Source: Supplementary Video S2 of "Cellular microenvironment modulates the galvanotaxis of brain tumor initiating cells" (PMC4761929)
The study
The authors use a microfabricated chip to apply a direct-current electric field to patient-derived glioblastoma cells, an immortalized glioblastoma line (U87) and fetal-derived neural progenitor cells, in 2D or in a 3D matrix, and track their migration by time-lapse microscopy. Some glioblastoma cells are also treated with inhibitors.

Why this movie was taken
It shows the non-malignant comparison cells, primary human fetal neural progenitors (line F54, label "F54 cells"), on a 2D surface coated with poly-L-ornithine and laminin. No drug treatment is indicated. Single panel, greyscale transmitted light, no fluorescent marker. The white arrow marked 1 V/cm gives the applied field and points left; by the usual convention a field arrow points toward the cathode. The printed clock runs from 00:00 to 07:05; it is labelled "MM:HH" but is most likely hours:minutes, which would mean about 5 min between distinct frames. Scale bar 100 µm.

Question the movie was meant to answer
How do these cells behave in the field, in shape, orientation and movement, and is there any directional bias relative to the field?

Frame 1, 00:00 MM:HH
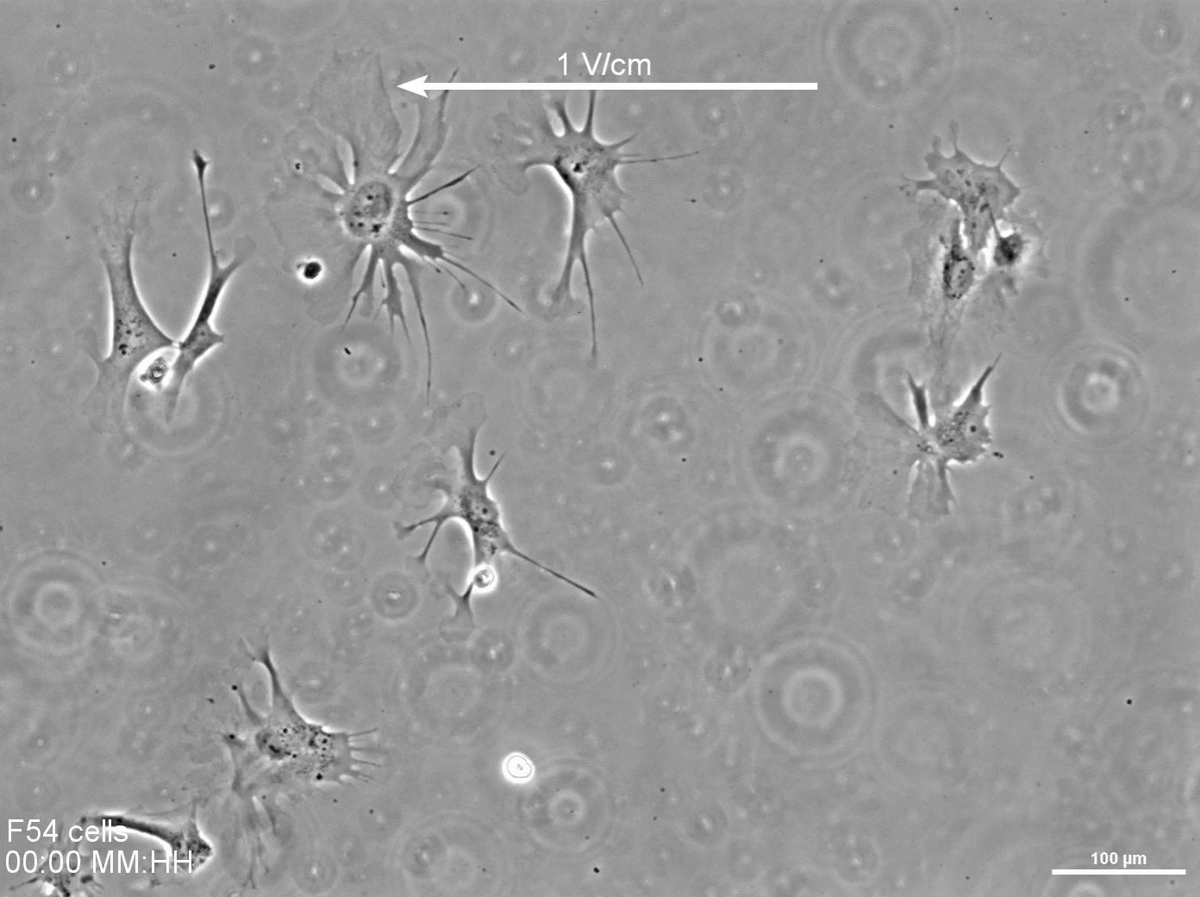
These fetal neural progenitors (F54) crawl by gripping laminin through integrins. Actin polymerization pushes out thin lamellipodia and filopodia, new adhesions anchor them, and myosin contraction pulls up the body and detaches the rear. Without a cue, each cell chooses its own front. A direct-current field can bias that choice: in other cells, it is thought to redistribute charged membrane proteins and skew signalling through PI3K and small GTPases, so that protrusion wins on one side. The experiment asks whether these non-malignant cells acquire such a bias, and whether toward the cathode, which the arrow conventionally indicates.

At time zero the cells are sparse, well spread and mostly multipolar, so most can respond without crowding, although a few touch neighbours. They show no shared axis. The largest cell radiates processes all round its nucleus, with broad, thin lamellae mainly on its cathode-facing and upper sides and narrow spikes, perhaps filopodia or retraction fibres, toward the anode. The elongated pair near it instead extends processes largely across the field. The few small, rounded phase-bright bodies are probably poorly attached or dying cells, or cells in division. One frame cannot reveal movement, nor whether the field has already acted, so this lamellar asymmetry is only a baseline to test.

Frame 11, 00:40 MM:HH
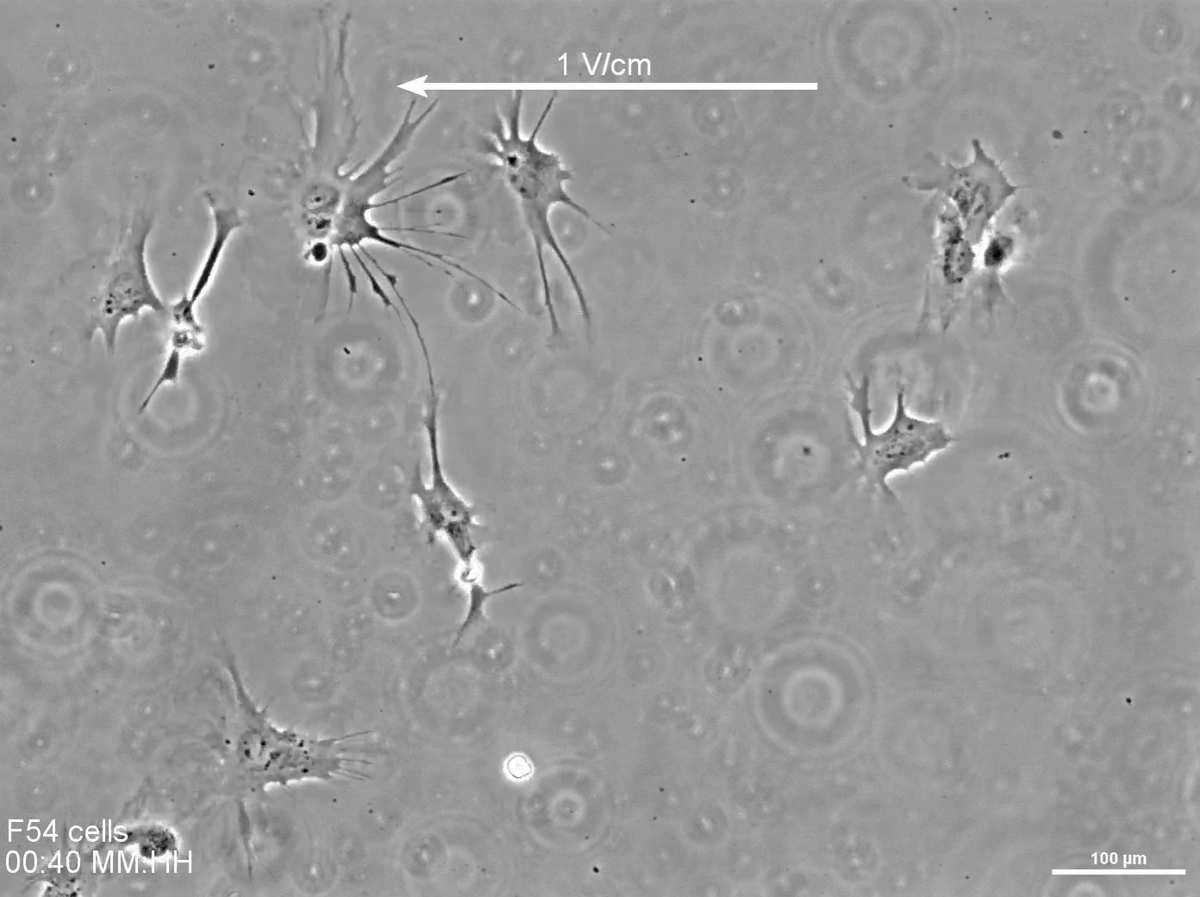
Several progenitors now share a direction: their bodies shift toward the cathode while neighbouring specks and the isolated rounded cell stay put, which argues against stage drift. If the clock is hours:minutes, the largest cell, its upper neighbour and the lower cell on the anode side each advance roughly 40 µm, about 1 µm/min; the central and lower-left cells move less.

The largest cell's body advances beneath its faint cathode-side lamella, while its anode-side spikes stay pinned near their tips. This supports reading those spikes as trailing processes whose laminin adhesions have yet to release. Its body also catches up with a small dark rounded body, probably a dead cell or debris, that lay ahead of it, and now touches it.

The central cell instead withdraws processes from both its cathode and its anode side, probably by adhesion turnover and myosin pulling, so it becomes elongated across the field. Its upper process meets one from the largest cell, and the two remain in apparent contact.

The response is uneven: the upper anode-side cluster barely advances, and the elongated pair mainly retracts and rearranges its processes. This fits cathodal galvanotaxis, though without a no-field control spontaneous movement could contribute.

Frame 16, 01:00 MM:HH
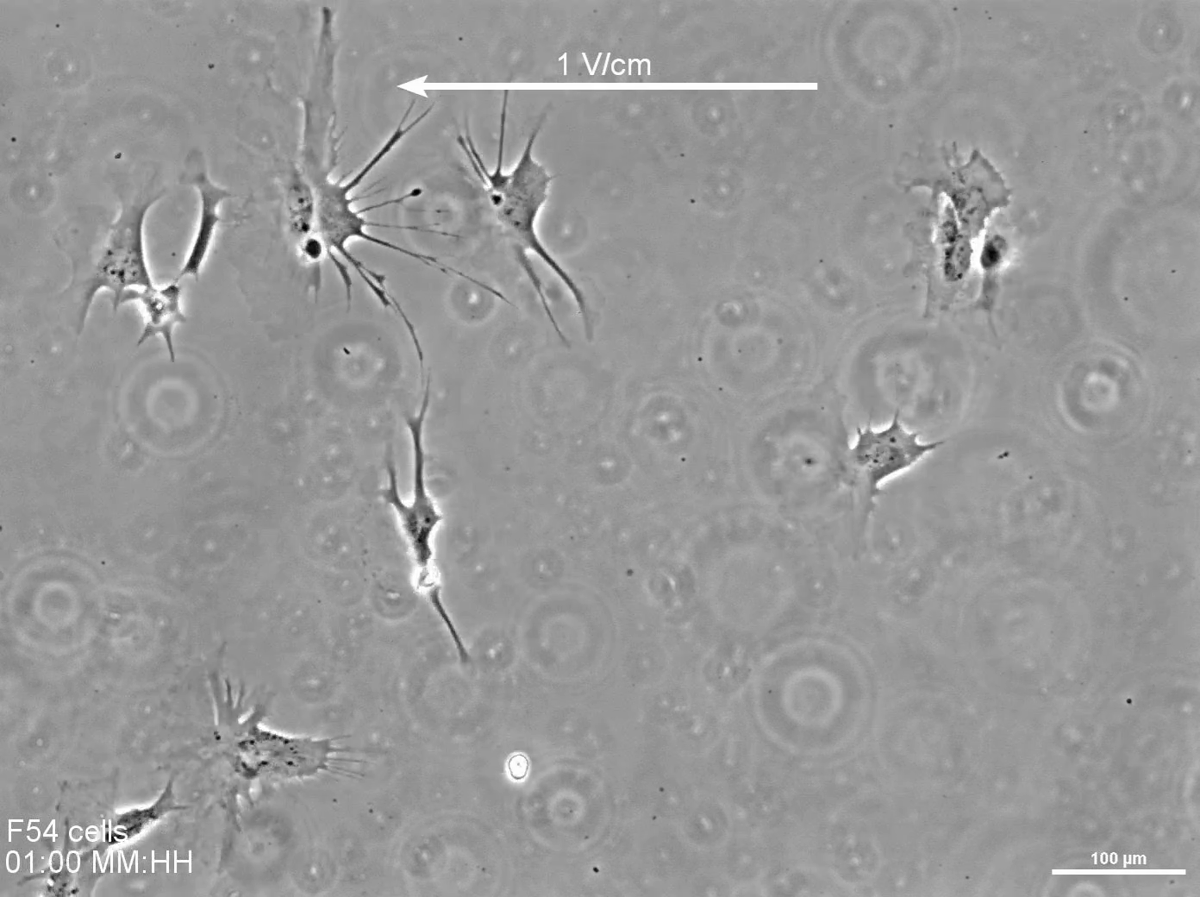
Cathodal drift continues, but the cells take it up at different times. The central cell, slow before, now leads: its body moves about 20–25 µm toward the cathode, a little over 1 µm/min if the clock is hours:minutes. The rounded phase-bright body attached at its lower end is carried about 30 µm with it. It travels broadside, with its long axis still across the field, so its displacement need not follow its elongation. Its upper process still appears to meet the largest cell's, so contact has not blocked movement.

The largest cell slows to roughly 10–15 µm, taking the dark body at its cathodal margin along. One of its anode-side spikes thins, then shortens into a terminal bulb late in the interval, as expected when a laminin adhesion lets go and the process recoils, supporting the trailing-process reading.

Process loss is not confined to the anode side: the lower anode-side cell abruptly withdraws its long upper processes while edging toward the cathode. The upper cluster remains nearly stationary, and the dark cell at the lower left elongates with a process toward the anode, so the field appears to bias motility without dictating each protrusion.

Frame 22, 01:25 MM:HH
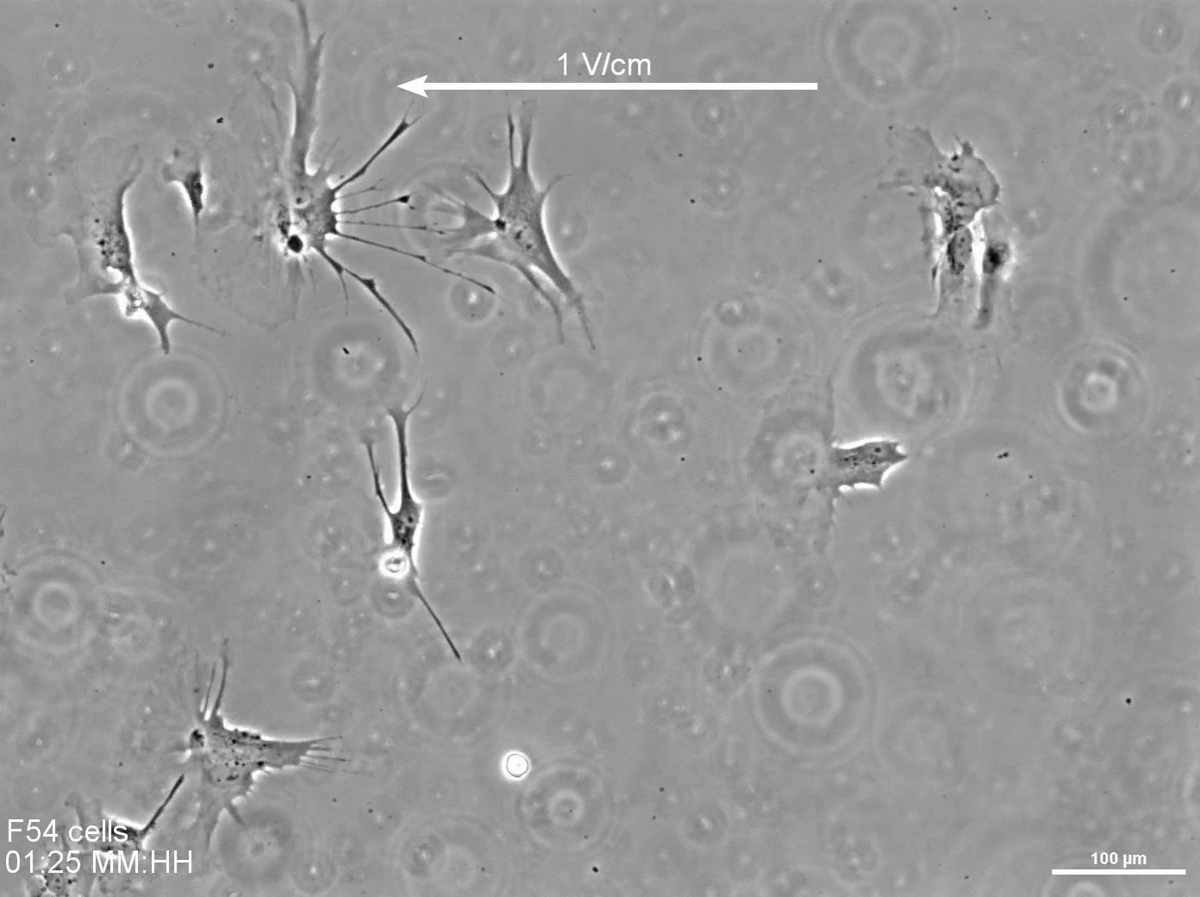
Cathode-directed protrusion is spreading, even among cells that are not yet advancing. The upper neighbour's body shows no net cathodal movement, yet it fans out a new thin, ribbed lamella toward the cathode, reaching the largest cell's trailing spikes. The elongated pair's larger cell also broadens cathodally, and the upper cluster extends a small lamella that way. Probably actin assembly is becoming biased before enough traction develops to move the body, though spontaneous repolarization remains possible.

The lower anode-side cell shows the coupled state: it aligns with the field behind a faint cathodal lamella as its rear retracts roughly 25 µm, presumably through myosin contraction and adhesion release. The small spindle-shaped cell frees its lower process from its neighbour and shortens abruptly.

The largest cell and the lower-left spread cell advance about 15 µm. The dark lower-left cell breaks the pattern: its anode-side process extends about 25 µm further by 01:15, reaching the margin of the spread cell beside it, then thins and draws back by about 15 µm. Probably it is an exploratory protrusion that failed to keep its hold on that cell.

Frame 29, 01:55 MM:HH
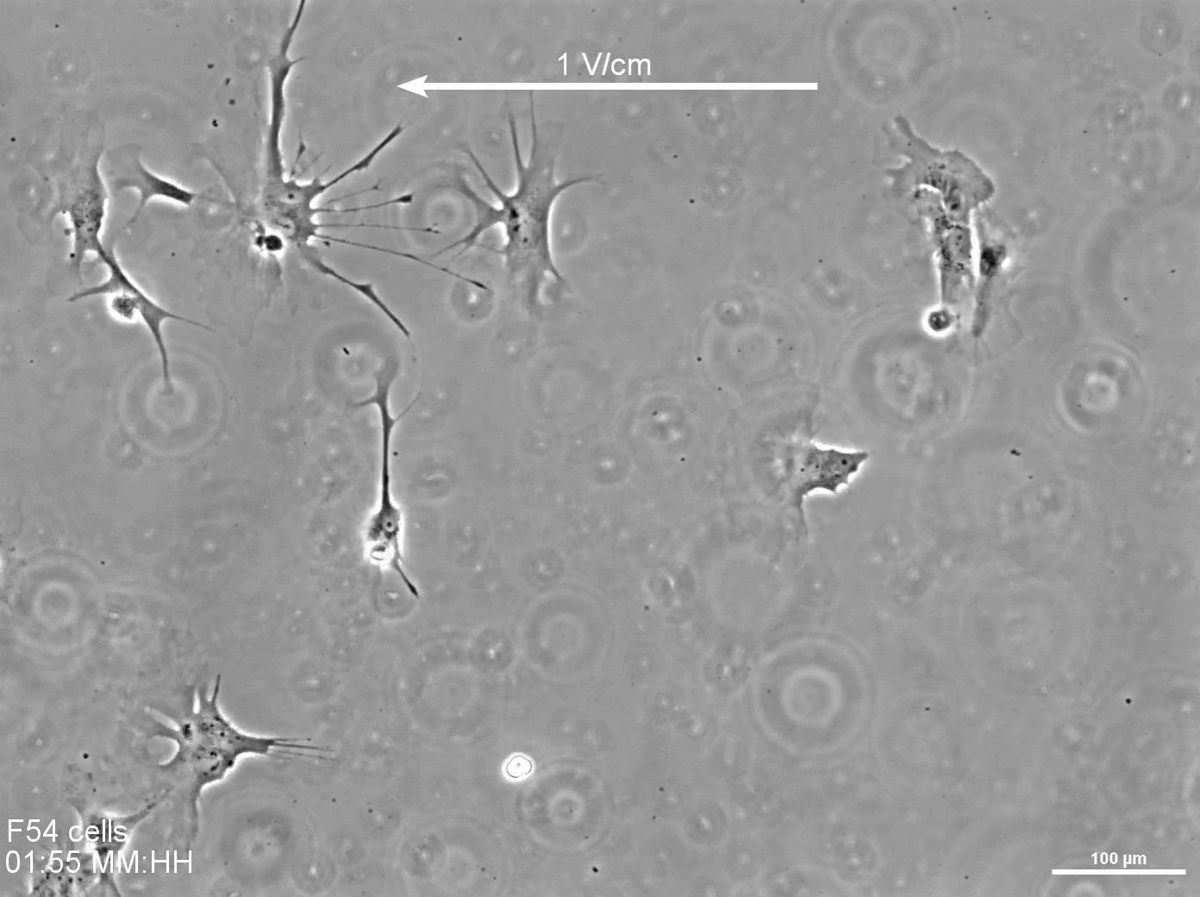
Front–rear polarity is now spreading to cells that lacked it. The small spindle cell, which had lain across the field, swings round, fanning a broad lamella toward the cathode while its body narrows into an anode-side tail. Probably actin assembly has settled on the cathodal side and myosin is tapering the rear. The largest cell and the elongated pair's larger cell advance about 20–25 µm, and the lower anode-side cell about 30 µm, still near 1 µm/min. The largest cell's spikes stretch as its body leaves their nearly fixed tips.

The central cell instead absorbs one upper process and shortens its lower one, still drifting cathodally while lying across the field. The upper neighbour's cathodal fan narrows into spikes and an anode-side process extends, so its earlier bias was not persistent.

What appears to be one loose, rounded body sweeps anodally past the cells. Electrophoresis or fluid flow could move it, but the cells travel the opposite way, arguing for active crawling rather than passive drag.

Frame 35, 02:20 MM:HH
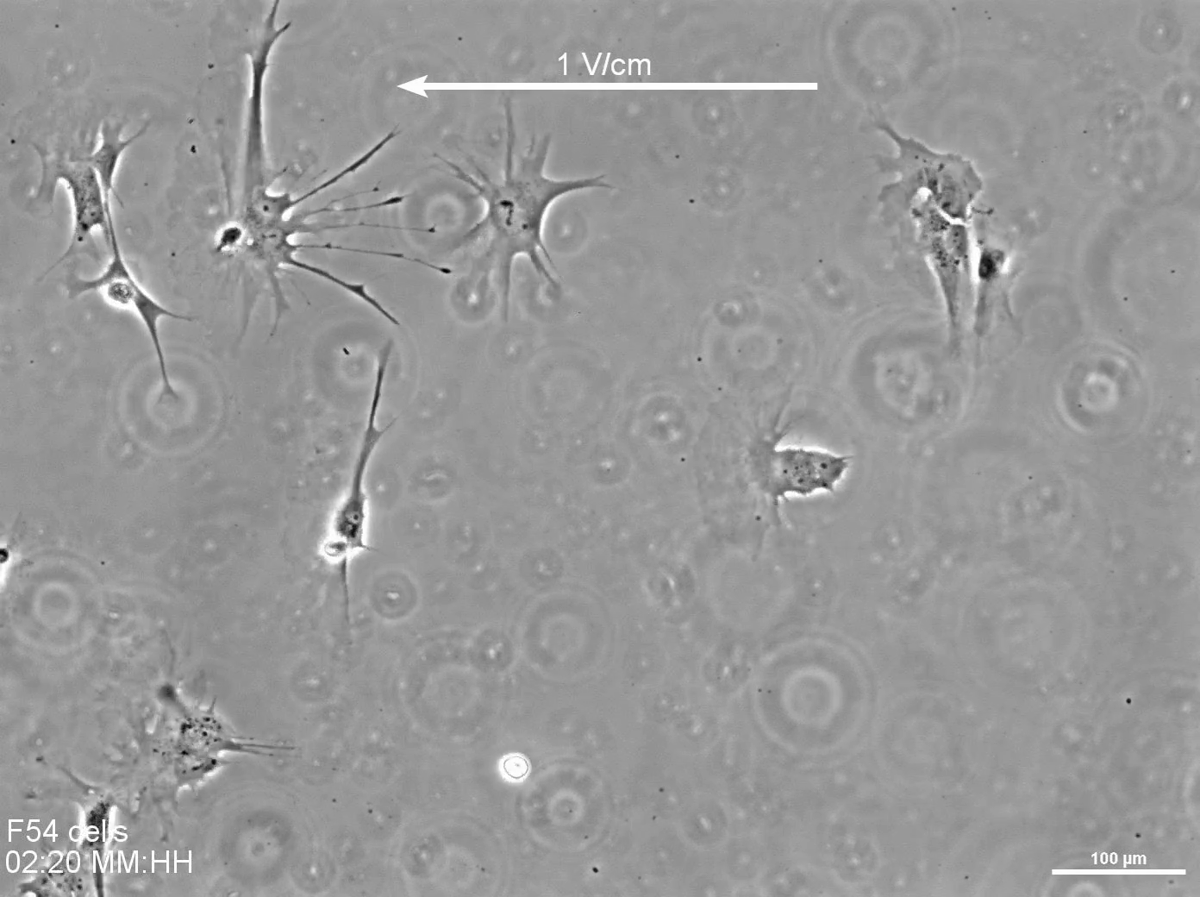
Front–rear coupling is tightening, with trailing attachments failing one at a time. The small spindle cell is the clearest case: its anode-side tail lets go within about 5 min and its body contracts sharply, then it travels cathodally until it meets the elongated pair's larger cell, where it re-elongates alongside it. Contact probably redirects its protrusions; the field did not visibly prevent that.

The largest cell advances another 20–25 µm, yet its spikes behave differently: most tips stay put while one long thin spike, above the thick lower one, slips forward about 30 µm, suggesting local loss of laminin adhesion rather than global release. The central cell's body moves about 25 µm while its upper tip barely shifts along the field, so the cell tilts.

The upper neighbour remains nearly stationary and multipolar, so polarization is still not universal. The upper cluster edges no more than about 10 µm cathodally. The loose rounded body that had reached the cluster's lower end passes it and moves on toward the anode, slowing, again opposite to the crawling cells.

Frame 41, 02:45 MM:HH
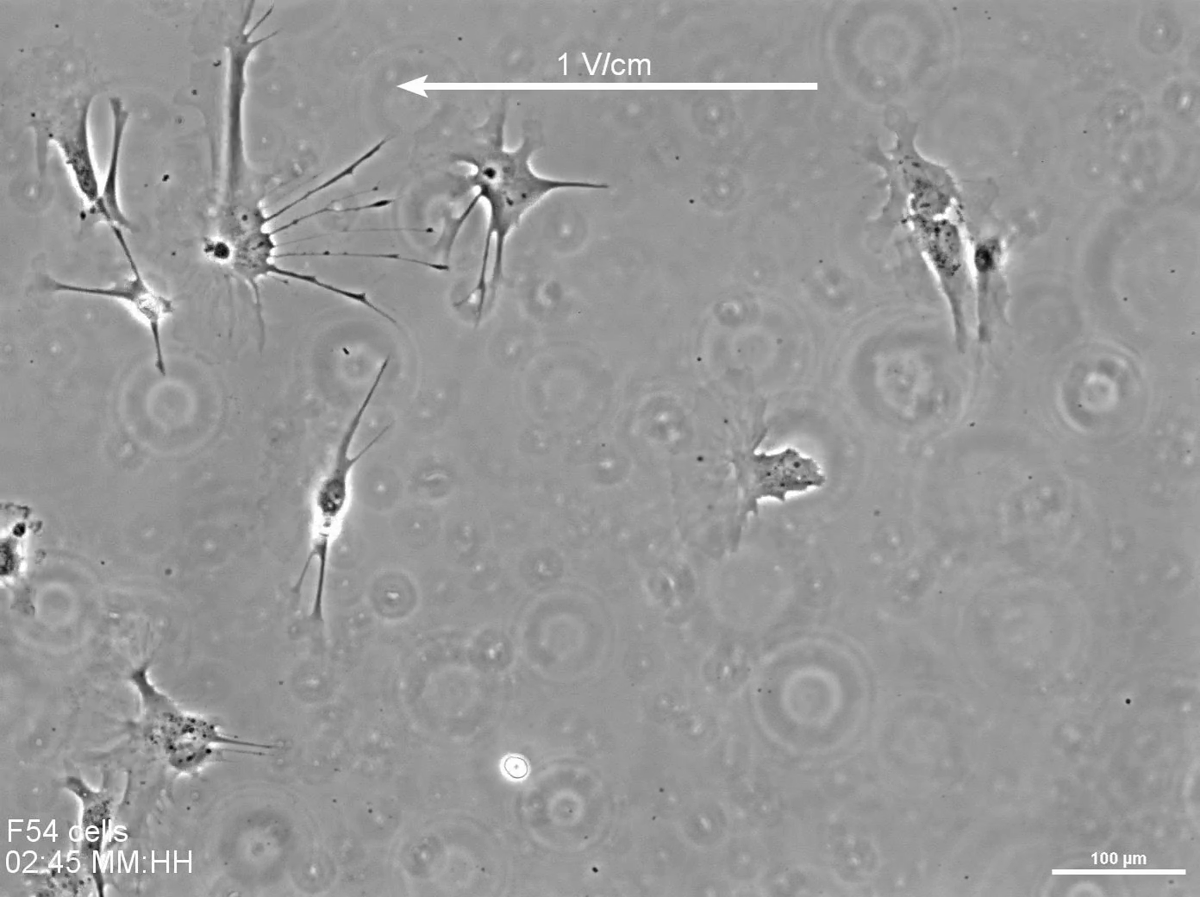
Cathodal migration continues, but protrusion and body movement separate in the left-hand group. Its phase-bright lower cell extends its cathode-side process by about 20 µm while its body moves roughly 25 µm toward the anode, fastest in the last 5 min, as its anode-side and lower processes shorten. Probably those attachments and tension, perhaps including the process linking it to the group, still outpull the new front, so cathodal protrusion alone does not guarantee cathodal travel. The two cells above it narrow across the field.

The largest cell, the lower-left spread cell and the upper cluster advance about 10–15 µm, and the lower anode-side cell nearly 20 µm, all below 1 µm/min. The largest cell's spikes hold as its rear margin pulls into bright arcs between them, suggesting contraction against persistent adhesions. The upper neighbour finally moves, but more across the field than along it. A partly visible cell at the cathode-side edge spreads anodally, so the bias remains incomplete.

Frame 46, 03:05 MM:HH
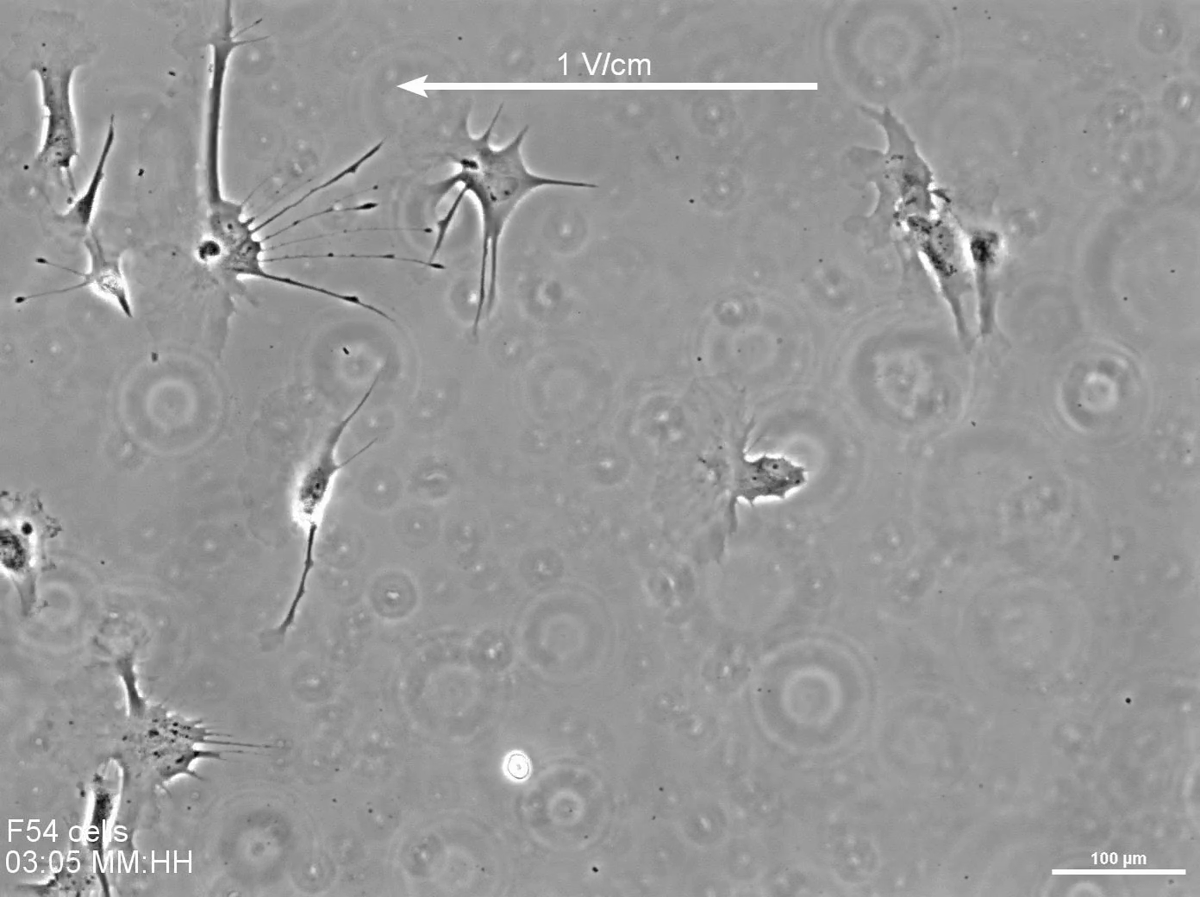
The left-hand group's phase-bright cell reverses last interval's anodal slip. Its body moves roughly 25 µm cathodally, mostly in the first 10 min, then nearly stalls while its cathode-side process forks and thins into two bulb-tipped strands. Only in the last 5 min does its lower process recoil, so adhesion release did not drive the advance. Traction from the front probably did, before that front lost its lamella.

The central cell now offers an explanation for its broadside travel: a faint lamella spreads along its cathode-facing flank as the body advances about 15 µm, suggesting that actin assembly is biased along the side rather than only at its ends. The lower-left spread cell pulls its rear margin inward, leaving several anode-side spikes, as in the largest cell, whose own spikes hold while it barely advances.

The upper neighbour finally edges about 10 µm cathodally. The cell at the cathode-side edge still spreads anodally, so the bias remains a population tendency.

